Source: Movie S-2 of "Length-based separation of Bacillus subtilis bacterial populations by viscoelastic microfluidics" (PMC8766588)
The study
The authors run B. subtilis, a rod-shaped bacterium found as single rods and as chains of varying length, through a straight microchannel (20 µm wide, 50 µm high). The cell suspension enters from the side inlet and a poly(ethylene oxide) (PEO) sheath fluid from the middle inlet. They test whether cell length affects position across the channel, and how flow rates, PEO concentration and channel length matter.

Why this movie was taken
It looks at the outlet end of the device, where the channel widens into an expansion region leading to seven outlets. O1 marks outlet 1, a side outlet next to the channel sidewall. Cells (strain ATCC 6633) are ethanol-fixed, so not alive, and stained with methylene blue; there is no fluorescent marker. Single view, high-speed camera on an inverted microscope, 30 µs exposure. Printed settings: sample flow (Qs) 5 µL/min, sheath flow (Qsh) 40 µL/min, PEO (c) 100 ppm, channel length (L) 15 mm. Scale bar 40 µm. Frame interval not stated.

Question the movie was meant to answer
Which cells, of what lengths, pass through this region, along what paths, and which enter O1?

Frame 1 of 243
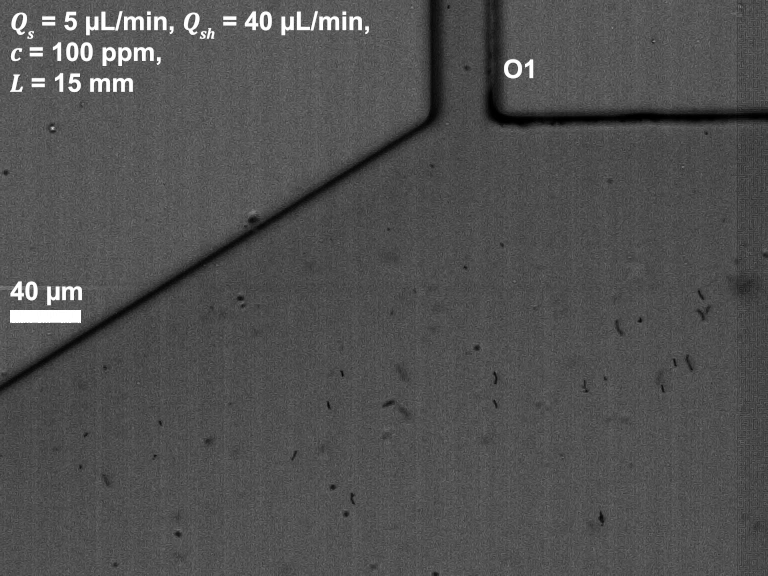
Bacillus subtilis divides by building a septum, and daughters that do not cut the shared wall stay joined, so one culture contains single rods and chains. Ethanol has fixed these cells, freezing that length distribution and ruling out swimming or growth; only fluid forces can move them. The cells enter beside the sidewalls, flanking a PEO stream. In other viscoelastic flows, stretched polymer creates uneven elastic stresses that push particles sideways, usually faster when they are larger. Longer chains should therefore travel further toward the centreline over 15 mm, while short rods stay near the wall and leave through O1. The expansion spreads these positions apart so that they can be read.

Here, methylene blue-stained cells of mixed length are already in the expansion: short rods of about 4–5 µm and longer, sometimes bent forms near 8–10 µm, probably chains, though septa are not resolved. Blurred cells lie at other depths. Most of the recognisable rods occupy a band well away from the sloping sidewall, and no clear rod sits in O1, only small specks that may be debris. Many rods lie steeply across the presumed flow, perhaps turned by the widening stream. One frame cannot show paths or sorting.

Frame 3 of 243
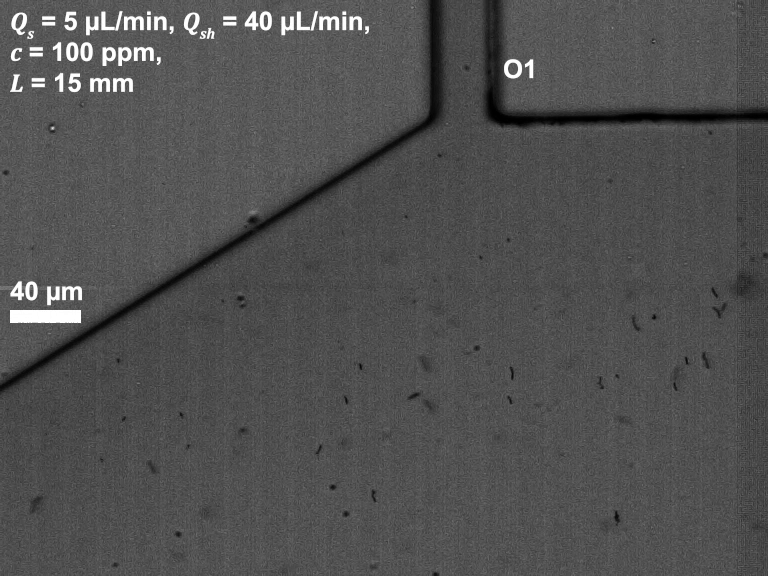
The fixed cells are being carried passively by the stream, which slows and fans out as the channel widens. Cells entering the expansion advance up to about 25 µm over this interval, while rods near the outlets advance only about 9 µm. Paths rise most steeply near the sloping wall and flatten toward the interior, as expected for a diverging flow. Such a flow compresses a rod along its path and stretches it sideways, which supports the earlier idea that widening turns the cells crosswise.

Length makes no obvious difference to transport here: a longer rod and its shorter neighbour travel together, keeping their spacing. Any length sorting probably happened upstream. Some blurred cells overtake sharper neighbours, probably because they ride nearer mid-height, away from the slow fluid at floor and ceiling.

No recognisable rod enters O1. A tiny speck curves toward its mouth, but could be debris or a rod seen end-on. The speck already inside O1 has not moved, so it is stuck rather than being collected.

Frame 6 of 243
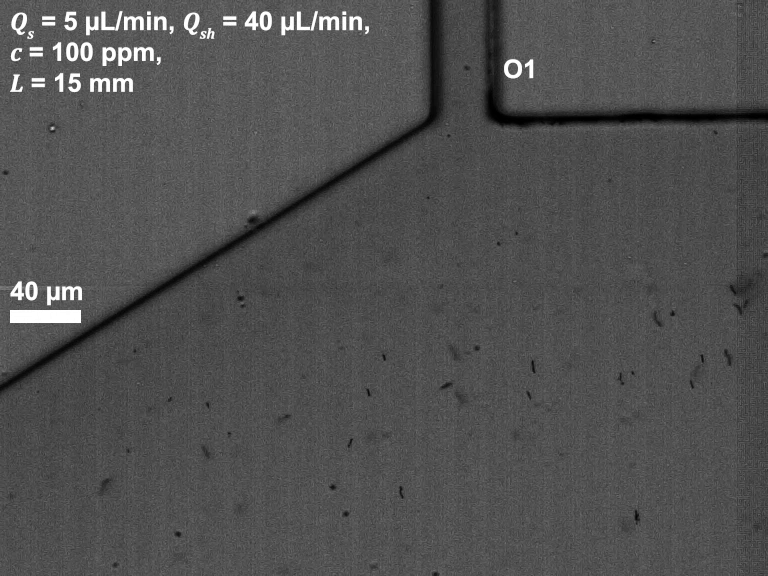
The widening stream carries the fixed cells past O1 toward inner outlets, whatever their length. A longer rod and the shorter rod beside it both advance about 11–12 µm along nearly parallel, gently rising paths, so the expansion seems to preserve the order set upstream rather than sort cells again.

Depth makes a stronger difference. A blurred cell near the entry advances about 40 µm while sharper objects close by cover only about 15 µm, so part of the slowing I described earlier reflects height in the channel. Shear across that depth probably also tumbles cells: one blurred object changes from a round spot to a slanted streak, as a rod tipping from end-on would. The longer rod's curve straightens, perhaps by rolling or by flexing at a joint.

Only specks approach O1. One has reached its mouth and another follows, but neither is identifiable as a short cell. Several dark dots in the rods' path stay fixed, probably stuck cells or debris.

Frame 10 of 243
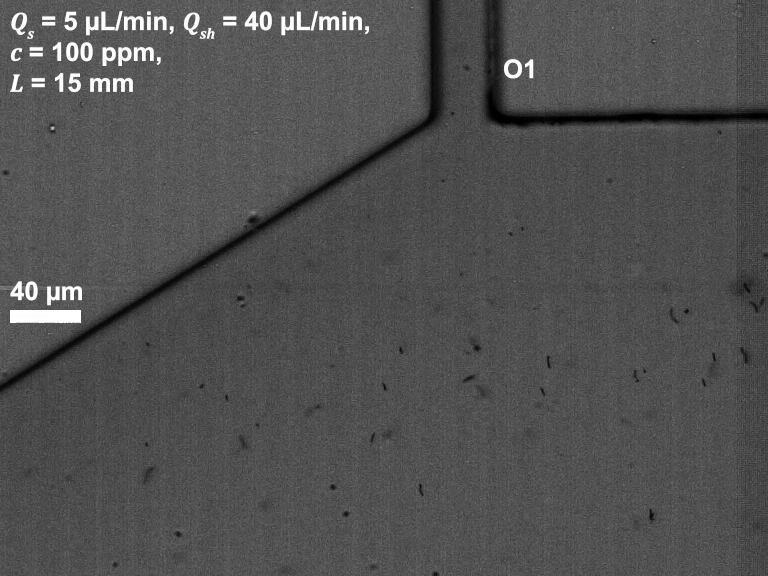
The stream continues to carry the fixed cells past O1, and paths depend more on starting position and depth than on length. The longer rod advances about 9 µm and its short neighbour 7–8 µm, both still crosswise, so neither steers differently once in the expansion. Blurred cells nearer the entry cover 20–25 µm, consistent with faster fluid at another depth. One blurred cell reaches a stationary dot without being deflected, so the two are probably at different heights, with the dot stuck to a channel surface.

The curved, chain-like form closes slightly on the dark spot ahead of it, as does a smaller bent form on its own companion. These pairs are therefore probably separate particles in slightly different flow layers, rather than joined cells.

Near the sloping wall, one speck moves about 12 µm to cross into O1's mouth and another curves after it, showing that O1 draws in fluid close to this sidewall. No resolvable rod follows. The specks might be short cells seen end-on or debris, so O1's cell lengths remain unknown.

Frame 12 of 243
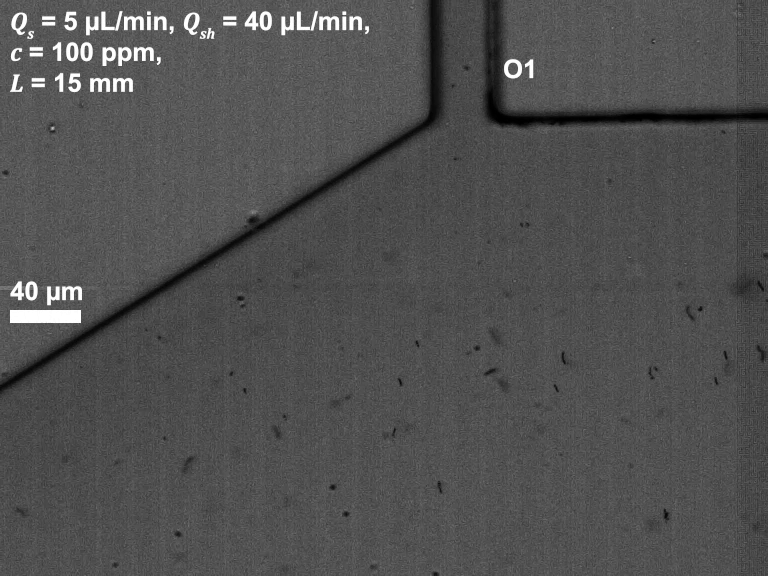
The fixed cells keep drifting passively past O1, and depth still separates them more than length does. The longer rod and its shorter neighbour each advance about 8 µm, while blurred cells nearer the entry cover 20–23 µm. The blurred cell that had reached the fixed dot now lies about 12 µm beyond it, with the dot unmoved, which supports their being at different heights. The longer rod's bend, which had straightened, now faces the opposite way, as it would if a rod with a fixed bend were rolling about its long axis.

The curved chain-like form and the smaller bent one close further on their dark companions, strengthening the case that these are separate particles. One rod lies nearly along its path while most others sit crosswise, so the expansion does not align every cell; it may have started at a different angle or depth.

One speck travels about 16 µm up O1 and the next approaches its mouth, still unidentifiable as cells. All objects slow in the same proportion within this interval; this is uneven frame timing, not braking of the cells.

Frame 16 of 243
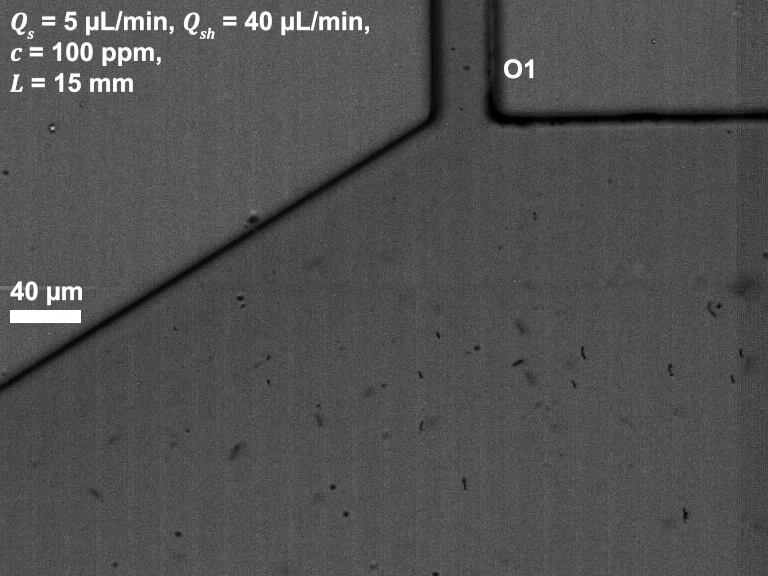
The stream keeps carrying the fixed cells past O1, still in an order set by lane and depth rather than length. The longer rod moves about 11 µm and its short neighbour about 10 µm. The rod lying along its path covers about 16 µm with the blurred cells beside it and has not turned crosswise, so it probably rides in a faster layer than the crosswise pair.

The curved chain-like form, moving faster than its dark companion, now nearly touches it. The smaller bent form has merged into one compact outline with its own companion, probably by overlapping at different heights, although rolling of a single bent chain could look similar. Below O1, two specks change from side by side to stacked, either one passing the other or a doublet turning crosswise.

The second speck moves about 28 µm and enters O1 while the first continues up it. No recognisable rod follows, so short-cell collection there remains unproven.

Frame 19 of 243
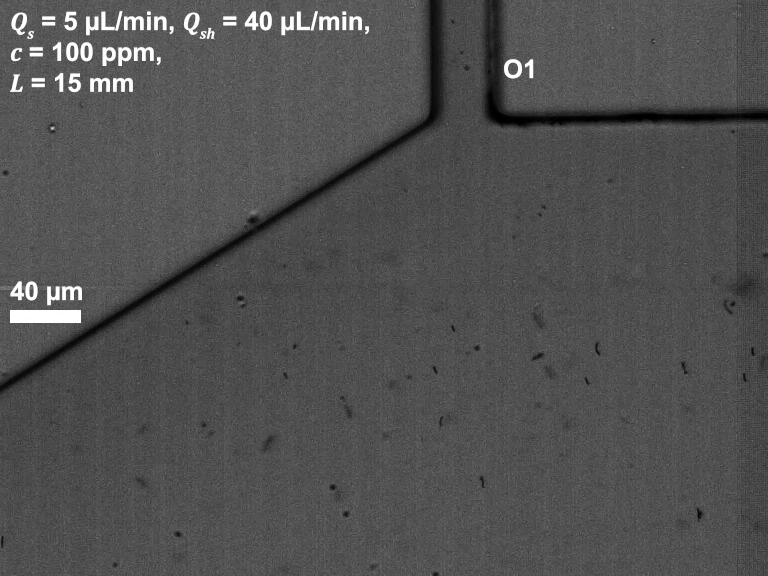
The stream is still carrying the fixed cells past O1, and similar-sized objects separate with depth. Two small, rod-like specks nearest the entry started one above the other. The one closer to the sloping wall then advanced about 16 µm against 10 µm for its partner. As fluid is usually slower beside a sidewall, that lead probably comes from a faster layer at another height. The longer rod and its short neighbour both move about 8 µm, still showing no length effect. The rod lying along its path covers about 12 µm and remains uncrossed.

A new, sharp rod enters at the upstream edge already crosswise, so some turning happens before the visible region. The curved chain-like form now overlaps its dark companion.

The speck pair below O1 has drawn slightly apart, favouring two separate particles over a rigid doublet, and is drifting past O1's mouth. The speck in that mouth has moved further up, but no recognisable rod follows.

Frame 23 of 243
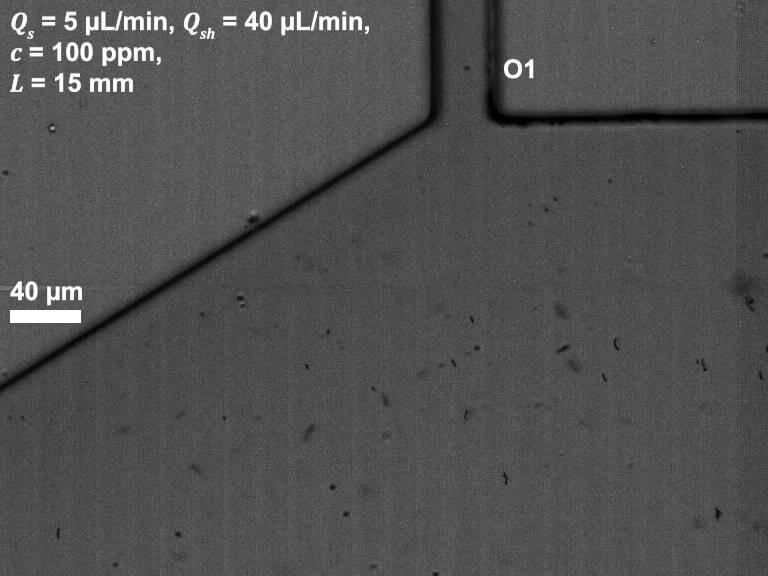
The stream carries most of the fixed cells past O1, and each cell's speed still depends on its place in the flow rather than its length. The longer rod and its short neighbour advance together again, by about 10–11 µm, while the rod lying along its path covers about 15 µm without turning crosswise.

The newly entered sharp rod moves about 32 µm, as fast as a blurred cell just downstream, and a curved sharp rod in mid-field gains on its blurred companion. This corrects my earlier emphasis: blur shows only distance from the focal plane, so it does not by itself mark a faster layer.

One bent outline farther downstream now looks like a rod with a speck trailing it, which suggests overlapping particles rather than a chain.

The specks below O1 have drifted beyond its mouth toward the inner outlets. The two mobile specks inside O1 have left the view, leaving only the stuck one. No recognisable rod follows them in.

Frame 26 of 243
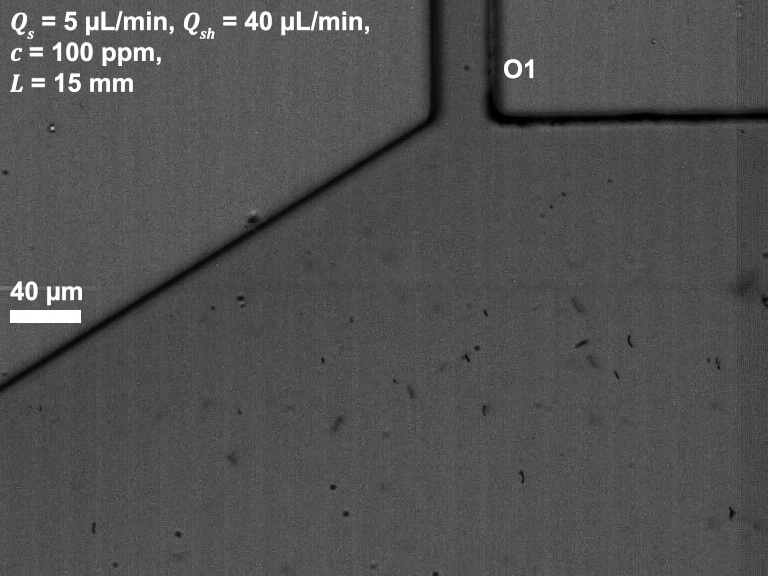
The stream still carries the fixed cells passively toward the inner outlets, with a fall in speed from the entry to the outlets as the flow widens. The sharp rod near the entry covers about 20 µm and the blurred cell ahead of it about 21 µm, whereas the longer rod near the outlets and its short neighbour move only about 8 and 7 µm.

The speck trailing a rod in mid-field has caught up and now touches it, which supports separate particles in different layers rather than a chain. The hooked rod farther inward keeps its kink as it travels, so that one is probably a chain fixed at an angle, though no septum is visible.

Beyond O1's mouth, three specks slide past one another, moving about 3–9 µm, and none turns back. No rod enters O1. Motion stops everywhere at once at the end of this interval because a frame is repeated, not because the flow pauses.

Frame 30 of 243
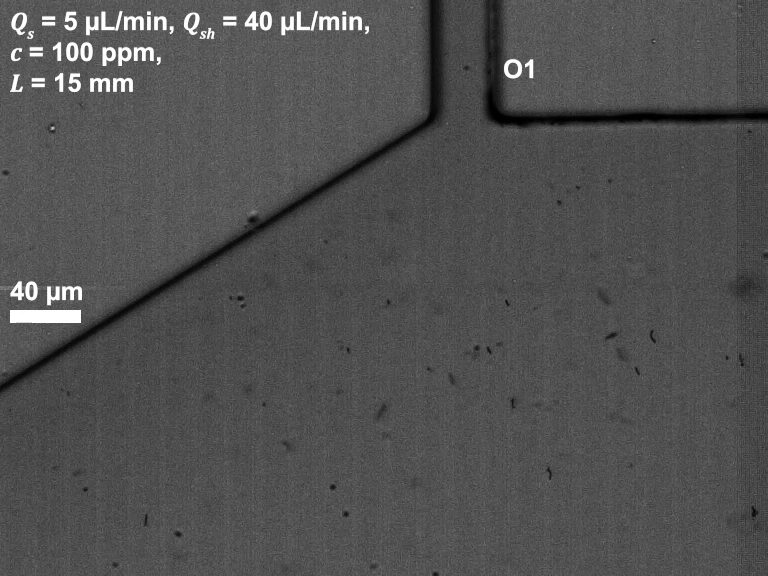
The stream still carries the fixed cells past O1, and the mid-field shows how independently they travel at different depths. The speck that had caught up with a rod has now overtaken it and lies just ahead, which settles that pair as separate particles rather than a chain. The same rod also passes over a stationary dot and emerges on the far side without deflecting, so the dot is probably stuck to the floor or ceiling.

The hooked rod farther inward keeps its kink over about 15 µm, strengthening the case for a chain or rod fixed in that shape. The longer rod and its short neighbour again advance almost equally, about 13 and 12 µm, against roughly 29 µm for the sharp rod near the entry.

All tracked cells roughly double their step together at the end of the interval, again pointing to uneven frame timing. The specks beyond O1 drift on inward, and no recognisable rod enters it.

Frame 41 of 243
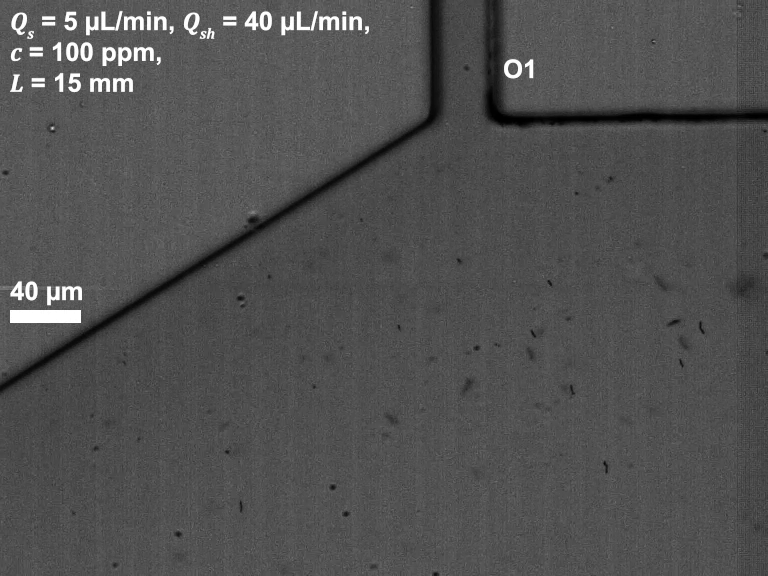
The stream keeps moving the fixed cells passively, and fluid layer again explains their speeds better than length. The longer rod and its short neighbour advance together, about 28 and 25 µm, while the hooked rod covers about 32 µm, still kinked, and the sharp rod near the entry about 54 µm, still crosswise.

In mid-field, a blurred cell gains about 20 µm on the sharp rod ahead and draws level with it, without either visibly deflecting. A small speck also passes over the stationary dot and comes out beyond it, more evidence that the dot is stuck. Neighbours that pass freely at different heights will not keep their spacing, so only distance from the wall, not order of arrival, can record upstream length sorting.

Past O1, all three specks drift on inward, but at different speeds: one that had overlapped the slowest leaves it behind, covering about 24 µm against 12 µm, while the leading speck covers about 19 µm. The slowest probably rides nearer the floor or ceiling, where fluid is slower. No recognisable rod enters O1.

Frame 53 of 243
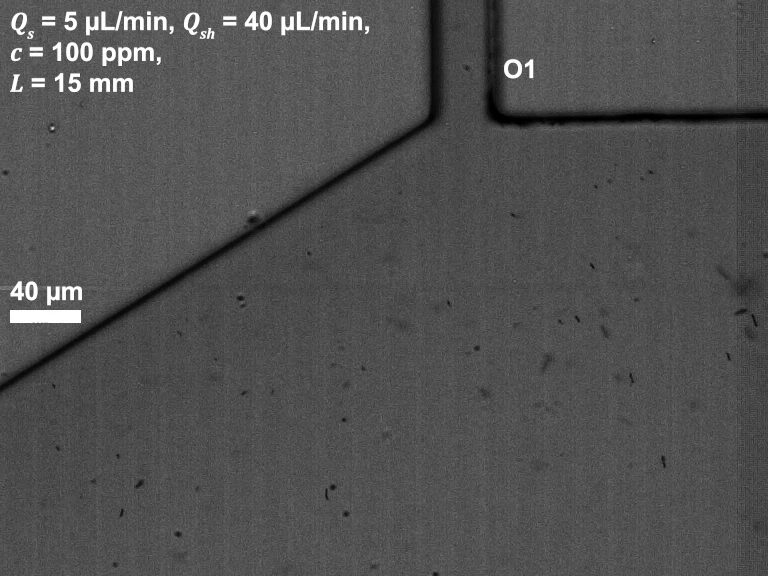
Flow still carries the fixed cells passively past O1, with speed set by place in the stream rather than length. The longer rod and its short neighbour advance about 30 and 27 µm, while the sharp rod near the entry covers about 48 µm and reaches a stuck dot. The mid-field blurred cell that had drawn level with a sharp rod now leads it, having moved about 43 µm against 26 µm, so they travel in different layers.

The hooked rod's kink flattens as it moves about 32 µm. It has probably rolled to show a fixed bend edge-on, although flexing at a joint is possible.

A small object rising steeply below O1 now shows as a short rod and is already inward of the mouth. Even this short cell therefore misses O1, suggesting that O1 draws from a narrow layer beside the wall. From that layer, one blurred object does turn into O1 and move up it; it is too far out of focus for its length to be read. More short rods arrive from upstream, but no sharp rod enters O1.

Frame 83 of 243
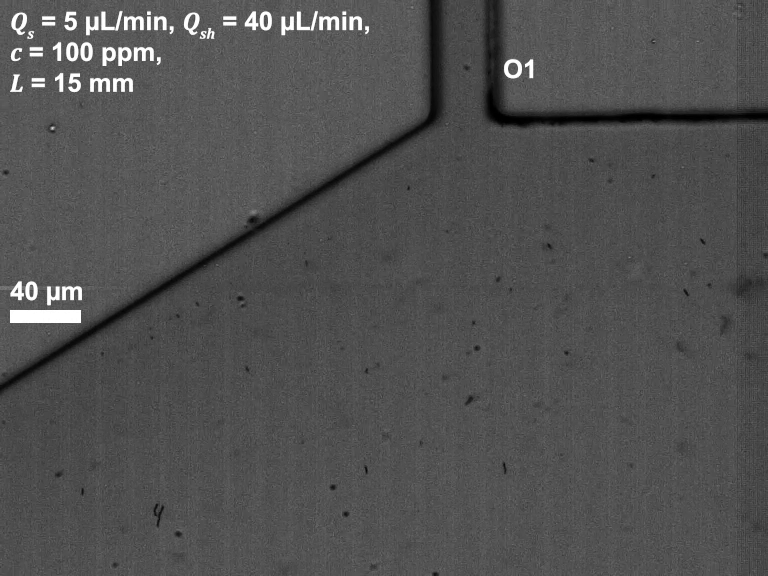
The flow now brings in the longest form so far, about 12–13 µm and probably a chain, with a bent rod about 7 µm long beside it. They enter separately and then overlap into a forked outline, so the fork is two cells crossing at different heights, not a branched chain. The long form travels a few micrometres farther from the wall than an earlier short rod, the direction expected from length sorting, but one case proves little, especially as its shorter companion shares the lane.

Layers remain independent. The sharp rod that had reached the stuck dot passes it and moves about 100 µm, still crosswise, and a second rod then passes the same dot. In mid-field, a trailing speck overtakes a rod, moving about 83 µm against 61 µm. The hooked rod's flattened kink returns facing the opposite way before it leaves view, which favours a fixed bend rolling about its long axis.

The short rod that missed O1 continues toward inner outlets. At least one speck of about 2–3 µm runs along the sloping wall, enters O1 near frame 70 and leaves view up it by about frame 81. A tiny elongated object beside the wall now nears the mouth, possibly a short cell. No recognisable rod has clearly entered.

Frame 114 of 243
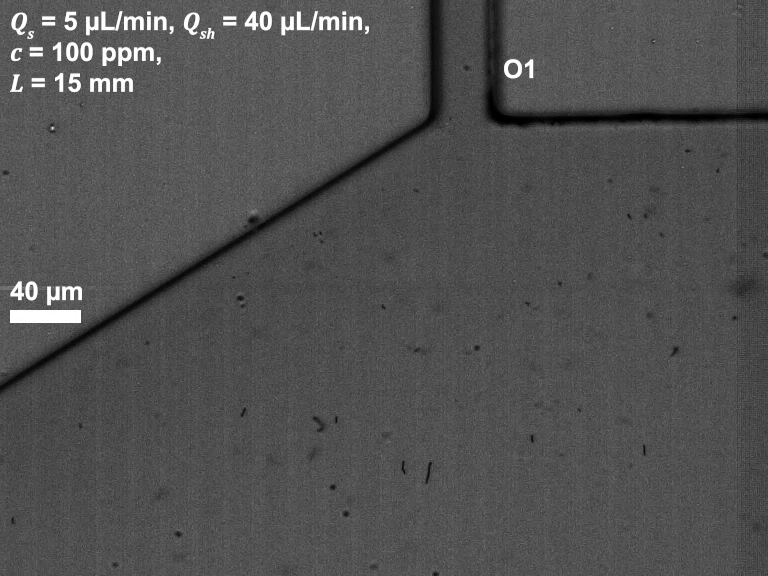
O1 now drains two small objects from the flow beside the wall. The tiny elongated one that was approaching the mouth enters near frame 100 and travels up out of view by about frame 111, while a second rounds the inner corner at about frame 102. Each is only about 2–3 µm, so either could be a short cell or debris.

The forked outline separates into two cells as they travel on, confirming the earlier reading of overlap. The long form, probably a chain, advances about 154 µm and its bent companion about 141 µm, opening a gap of roughly 14 µm while both stay crosswise in nearly the same lane. A short rod closer to the wall covers about 149 µm, so the chain's lead over its partner probably reflects a slightly faster layer rather than its length. The companion also crosses a stuck dot without deflecting, and its bend flips to face the other way, as a rolling bent rod's would.

A curved form about 10 µm long, slightly out of focus and probably a chain, enters roughly 38 µm nearer the wall than the straight long form. It keeps its bend and closes on a short rod in its own lane. Cells of similar length can thus occupy different lanes, although both travel far inward of the layer that feeds O1. Small specks bunch beside the sloping wall, showing how separate particles can mimic a chain.

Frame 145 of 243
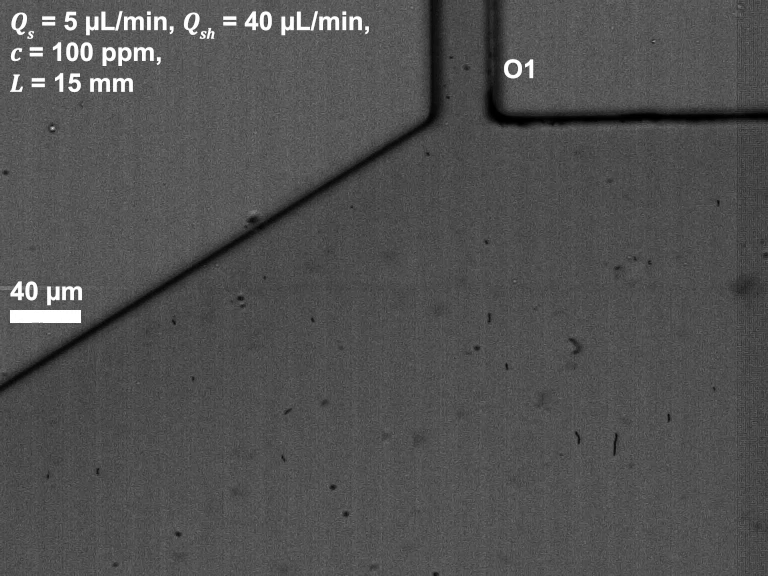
The flow still transports the fixed cells in independent layers, and a curved and a straight cell now show that length does not set their speed. The curved form, probably a chain, overtakes the short rod in its lane, covering about 151 µm against 101 µm without either deflecting. Yet another short rod nearer the wall travels about 149 µm, so fluid layer is the better explanation. The curved form keeps its bend, consistent with a shape fixed by ethanol.

The straight long form and its bent companion move about 107 and 100 µm, widening their gap to about 21 µm. Both turn slightly in the same sense, by roughly 5–15°, probably because the diverging stream turns them across its rising path. The companion's bend meanwhile straightens and reopens toward the opposite side, so this rod is probably rolling about its long axis as shear across the channel depth turns it.

O1 takes in several small objects from beside the sloping wall. One, slightly elongated and about 3 µm long, passes up it in frames 129–138; two from the bunched specks are inside by the end, with the third just below the mouth. These support the idea that O1 drains a thin wall-side layer. They could be short cells, end-on cells or debris; no long form is among them.

